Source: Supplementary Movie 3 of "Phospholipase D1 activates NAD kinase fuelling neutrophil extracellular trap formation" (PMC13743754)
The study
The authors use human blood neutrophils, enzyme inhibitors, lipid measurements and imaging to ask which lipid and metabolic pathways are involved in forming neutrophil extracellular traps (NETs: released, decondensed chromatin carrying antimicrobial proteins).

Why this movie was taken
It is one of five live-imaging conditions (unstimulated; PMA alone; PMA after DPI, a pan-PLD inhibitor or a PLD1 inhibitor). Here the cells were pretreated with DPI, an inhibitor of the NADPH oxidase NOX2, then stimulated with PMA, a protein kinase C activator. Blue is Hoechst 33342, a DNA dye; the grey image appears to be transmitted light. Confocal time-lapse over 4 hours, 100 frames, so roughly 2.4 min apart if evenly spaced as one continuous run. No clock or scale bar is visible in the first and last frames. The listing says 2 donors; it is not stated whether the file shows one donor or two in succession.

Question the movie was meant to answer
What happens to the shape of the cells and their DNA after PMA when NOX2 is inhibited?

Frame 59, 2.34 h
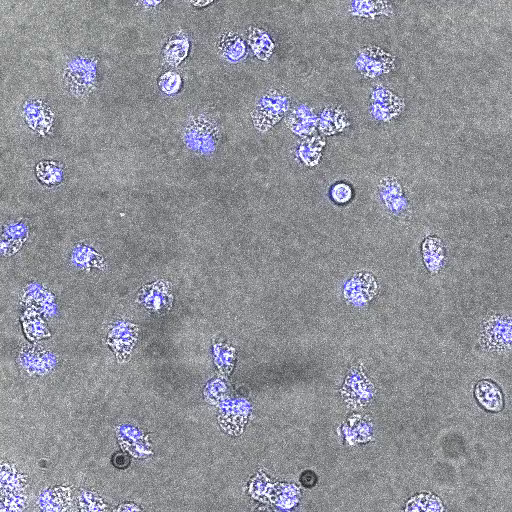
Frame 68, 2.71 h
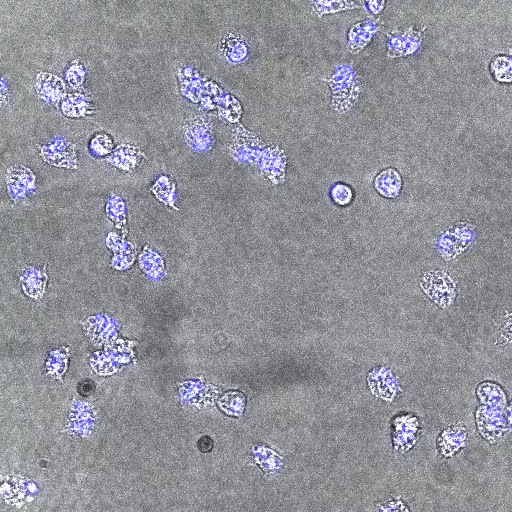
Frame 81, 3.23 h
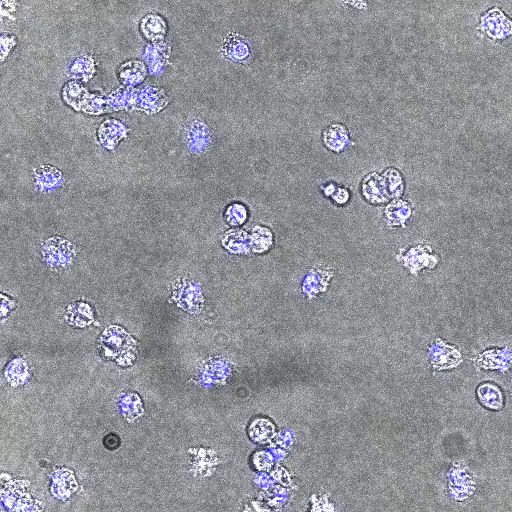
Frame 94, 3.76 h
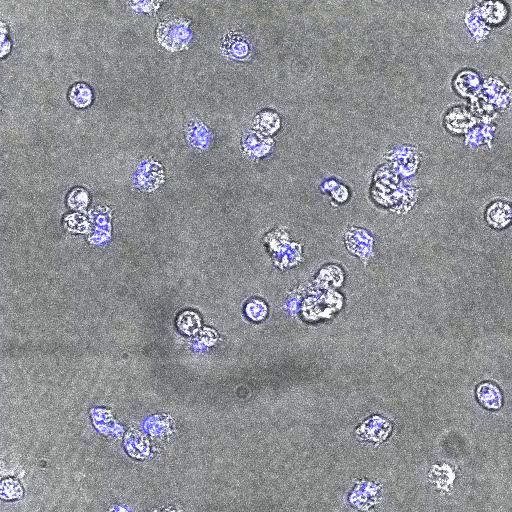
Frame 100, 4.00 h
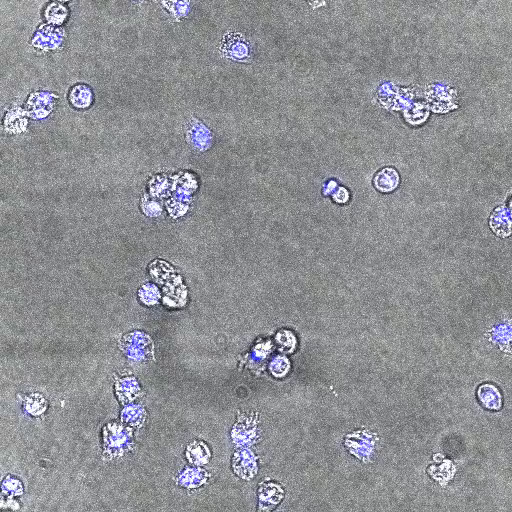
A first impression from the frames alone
Late bright, knobbly, bleb-like neutrophils that appear specific to the DPI condition. Seen: from about 3 h several cells acquire bright bulbous outlines whose knobs change within minutes, while DNA is never released. By my earlier comparison, such bright low-Hoechst structures did not increase in the unstimulated, PMA-alone or PLD-inhibitor movies. Inference: with the oxidant route closed, PMA-stimulated cells may take another route, such as apoptosis-like or contractile blebbing. If it is absent under PLD inhibition, then DPI and PLD inhibitors do not simply give the same blocked state: both could prevent NETs but leave the cells with different fates. DPI toxicity through mitochondrial flavoenzymes is an obvious alternative.

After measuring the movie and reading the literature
DPI-blocked neutrophils turn ragged and nuclei look compact
When DPI blocks the oxidant-making enzyme NOX2, PMA-stimulated neutrophils release no visible DNA but round up, clump and in a few cases stay ragged late in the movie, and the paper's own fixed images show small rounded nuclei that look like early apoptosis, although no death marker was used and untreated cells can look briefly ragged too.

First, what cannot be tested: there is no death marker, no DPI-alone movie and no second NOX2 inhibitor. The claim that the ragged look belongs only to DPI came out against it.

With PMA alone, nuclei swell and DNA spreads. With DPI first, no DNA release is seen in the movie. Cells instead round up, gain dark rims and gather in clusters. From frame 80 a few become ragged; I followed three positions among roughly 27-38 Hoechst objects per frame. One cell stayed knobbly about 41 minutes with no recovery by the end, one about 27 minutes before leaving the view, and the third is uncertain because it touched others. Very bright pixels rise about threefold in DPI and fall in the other four movies, but the rise starts early, so most of it is rounding.

Against specificity, unstimulated neutrophils show about 25-30 ragged episodes over 45 positions, each about 5-15 minutes, and recover. Shuffled scoring gave 4/30 late DPI, 1/30 early DPI and 1/30 late PLD1-inhibitor crops, too few to decide.

The stronger evidence is in the source's Supplementary Fig. 2, which my first report had not opened. At 4 hours, fixed DPI nuclei are mostly small, smooth and round or paired balls, whereas unstimulated and most non-swollen PLD1-inhibitor nuclei keep lobes. The plotted nuclear area is about 20 against about 45 um2, read by eye. In the movies the Hoechst footprint shrinks only under DPI, 137 to 87 um2, and is flat with the PLD1 inhibitor. Against this, the Hoechst peak falls too, which points partly to bleaching, focus or lifting, and many DPI cells remain motile.

So an apoptosis-like state under DPI plus PMA is now the best reading, at about 0.5, with reversible ruffling of living cells at about 0.3. Seen: shape, brightness and compact nuclei. Untested: death, whether the ragged cells are those with compact nuclei, and whether loss of NOX2 or a side effect of DPI at 10 uM is responsible.

The paper plots the smaller nuclei but, in the passages read, uses them only to show absence of NETs; its authors say their assays do not measure cell fate. That NADPH oxidase inhibition diverts PMA-treated neutrophils to apoptosis is already reported, according to a review I opened. What is left is the contrast with PLD1 inhibition: two blocks of NET formation that may leave different cells. The decisive test is annexin V, caspase-3 and an impermeant dye across all five conditions, adding DPI alone and a second NOX2 inhibitor.

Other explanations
(1) Reversible ruffling, retraction and clustering of living activated cells, about 0.3. For: recovering unstimulated episodes, motility to the end, rounding with PLD1 inhibitor. Against: does not explain small round nuclei across the fixed DPI field or the unrecovered cell.
(2) Direct DPI injury that is neither NOX2-dependent nor apoptotic, about 0.1. For: DPI 10 uM. Against: nothing here separates it; no DPI-alone movie. If the cells are apoptotic, DPI toxicity could equally be the cause, so the 0.5 above does not favour NOX2 as cause.
(3) Mostly optical, about 0.1: focus, lifting, bleaching, different display scaling. For: Hoechst loss, different contrast between movies. Against: knobs move and the fixed nuclei are independent of the movie. Rounder cells viewed from above could also make nuclei look smaller in the fixed panel.

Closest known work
PMC6131573 (opened at passages), nearest: a review stating that Remijsen et al. 2011 found that inhibiting autophagy or NADPH oxidase under PMA prevents chromatin decondensation and leads to apoptotic death in human neutrophils. Same: NOX2 block, PMA, no NETs, apoptotic fate. The primary paper was not opened. Left as new: only the late live outlines and the contrast with PLD1 inhibition in the same study.
PMC5859219 (opened at passages): hypertonic saline suppresses NETs and promotes apoptosis with cleaved caspase-3 and condensed nuclei at 210 min. Different agent, fixed cells.
PMC8614658 (abstract only): DPI almost totally inhibits NETs; cell fate not given in the text shown.
PMC2063942: requested, not available.

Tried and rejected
Hoechst-gated brightness as main evidence (inflated by falling Hoechst). Cross-movie dark-rim measure in a check (included black borders). Fixed-position Hoechst traces (too erratic). Raw episode count of 76 in the unstimulated movie (includes movie-wide stripes). Shuffled scoring as proof (underpowered). Splicing: frame differences even, no sign of it. Earlier favourite, living cells only changing shape (0.55), lowered to 0.3 after opening Supplementary Fig. 2.

